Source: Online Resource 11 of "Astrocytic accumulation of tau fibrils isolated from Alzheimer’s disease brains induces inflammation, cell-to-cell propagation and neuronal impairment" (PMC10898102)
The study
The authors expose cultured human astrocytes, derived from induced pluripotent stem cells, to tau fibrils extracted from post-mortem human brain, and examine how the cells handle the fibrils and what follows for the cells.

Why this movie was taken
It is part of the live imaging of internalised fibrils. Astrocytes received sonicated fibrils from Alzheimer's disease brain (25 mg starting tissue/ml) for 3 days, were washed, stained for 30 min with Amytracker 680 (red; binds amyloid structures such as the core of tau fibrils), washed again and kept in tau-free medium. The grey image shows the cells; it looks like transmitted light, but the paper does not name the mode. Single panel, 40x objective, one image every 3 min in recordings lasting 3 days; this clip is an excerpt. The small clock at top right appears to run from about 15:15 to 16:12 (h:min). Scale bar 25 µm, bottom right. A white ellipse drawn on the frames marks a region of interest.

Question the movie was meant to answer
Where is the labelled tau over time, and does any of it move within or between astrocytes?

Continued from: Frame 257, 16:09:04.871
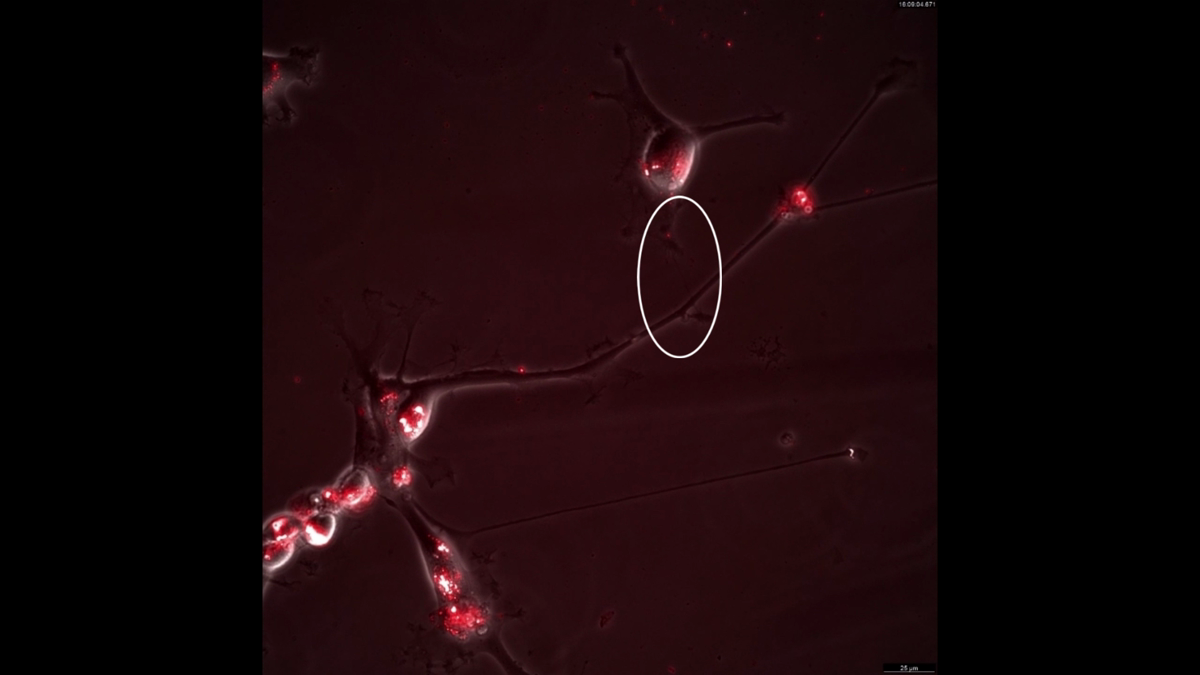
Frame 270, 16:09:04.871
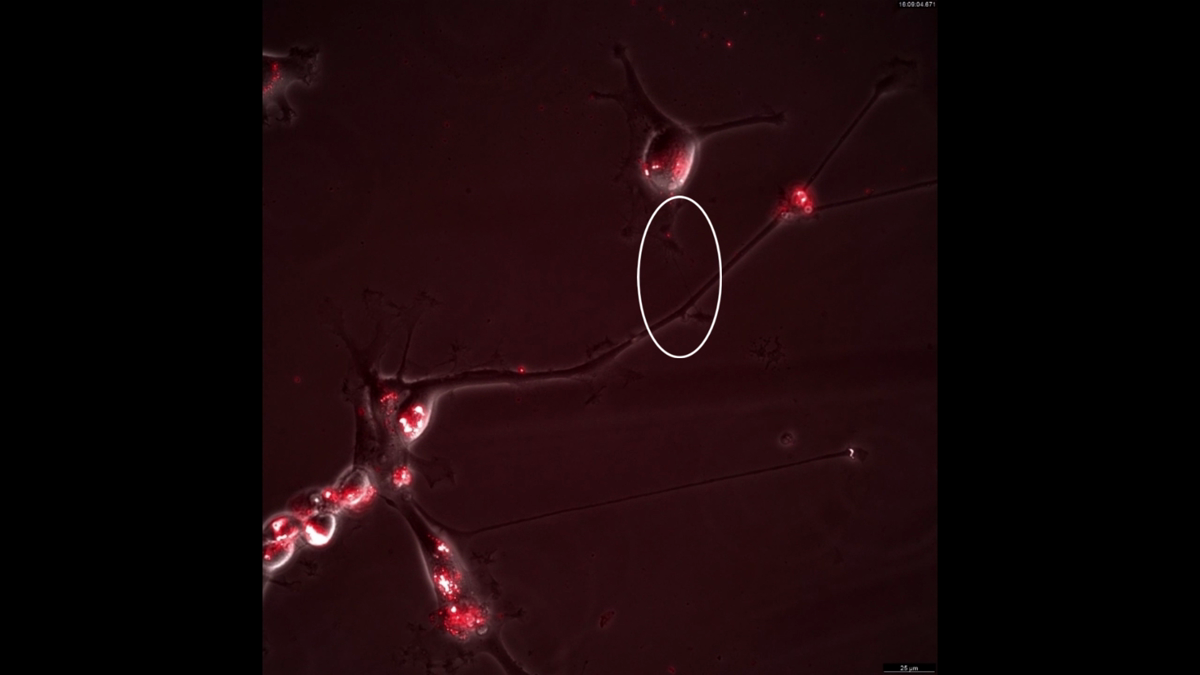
The astrocytes show no change here because the clock still reads 16:09:04. This is the same time point held on screen, so the stillness says nothing about whether either amyloid punctum has paused.

Summing the earlier steps, the faint punctum covered about 26 µm between 15:24 and 15:51, close to 1 µm per minute, as it left the process, followed the thread and reached the sheet. It then moved only about 7 µm in the next 18 minutes. In other cells, retrograde flow carries particles along thin actin protrusions at roughly 1–5 µm per minute (PMC2518865) and slows further in, behind the leading edge (PMC2535565), whereas microtubule motors move vesicles at around 1 µm per second during a run. The slow rate and the slowing inside the sheet fit actin-based transport toward the multipolar astrocyte. They do not exclude brief motor runs separated by pauses between images.

The particle still lies about 20 µm short of the cell body, so its arrival in the upper cell's territory is supported, but internalisation is not.

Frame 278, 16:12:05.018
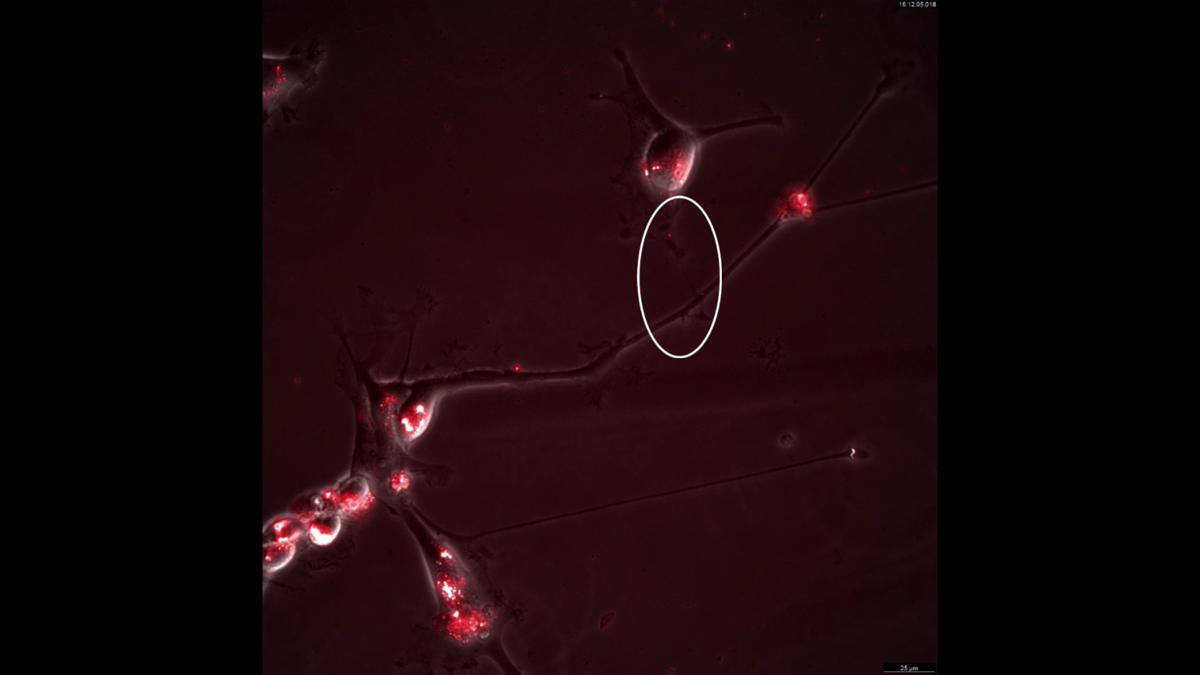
The multipolar astrocyte holds the faint amyloid punctum almost still while its sheet's narrow lower tip broadens and reaches slightly toward the long process. The label sits several micrometres inside that tip, so it is not fixed to the outermost edge. It could be held on the membrane or cortex, or be inside; uptake remains unproven. The thin thread still runs from the tip to the process. A faint speck also appears at the end of this cell's side branch, and another on the long process close to the thread's base. Arrival, local movement or a focus change could explain either.

In the long process, the bright punctum moves another 2–3 µm toward the cluster while the rounded cell at its base barely shifts, supporting slow movement relative to that body. The spindle-shaped cell carries its load about 3 µm farther out, and the small rounded body's fan thins again.

Overall, the clip supports one punctum changing territory between astrocytes along a thread that was there before it and remains after it. Actin-based transport is the likelier cause, but the movie does not show whether the label began or ended inside a cell.

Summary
Three days after exposure to Alzheimer's brain fibrils, the astrocytes hold most of their Amytracker-positive amyloid in cell bodies, as clumps and puncta consistent with vesicles. Little lies in the processes, and much of the load moves because cells move. The spindle-shaped cell slides toward the cluster until about 15:36, then outward from about 15:51, probably as actomyosin tension and adhesion shift.

A very thin thread joins the long process to the multipolar astrocyte's sheet by 15:18 and persists, faintly at times, to 16:12. One faint punctum on the process reaches the thread's base at 15:27, travels along it from 15:30, meets the sheet at 15:48 and lies within its outline by 15:57. It travels about 30 µm, near 1 µm per minute until 15:51 and then much more slowly; from 15:57 it mostly shifts with the whole cell. Another, brighter punctum drifts about 30 µm along the long process toward the cluster after 15:18. The far cell's body swings back and forth by about 5 µm.

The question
The movie answers this partly. Location is clear: label is concentrated in cell bodies, with sparse puncta on processes and a few specks outside cells. Movement is also clear: the bright punctum shifts along the process between 15:15 and 16:12, although it may be inside or on the surface. For movement between astrocytes, the frames at 15:15, 15:33, 15:48 and 16:00 show one punctum passing from the long process to the upper cell's sheet. Its small successive steps support a single particle. The movie does not show that it began inside one cell or was internalised by the other, and Amytracker does not prove it is tau.

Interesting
Both tracked puncta travel toward cell bodies at roughly 0.5–1 µm per minute. Retrograde actin flow could carry surface material at this pace; interrupted motor runs could also do so. Confidence is moderate for the transferred punctum and low for the other. Faster imaging with actin, membrane and lysosome markers, plus separate actin and microtubule inhibitors, would test this.

The thread is there before the punctum leaves the process and stays attached at both ends after it has passed, even as the process retreats about 7 µm after 15:51. The label therefore moved along a standing contact rather than on a retracting free end, which suits either a filopodium of the upper astrocyte or a nanotube-like bridge, as reported for tau between human astrocytes (PMC10276914). Confidence is good for the persistence and low for the type. Differently labelled membranes would identify its owner, and electron microscopy would show whether it is open-ended.

A loaded astrocyte advances into view at the field's edge, more than 100 µm from the upper cell, its label visible by 15:57 and further in by 16:12. Migration could spread amyloid without transfer. The movement is clear; its importance is uncertain. Tracking cells and label over the full three days, with migration inhibited, would measure it.

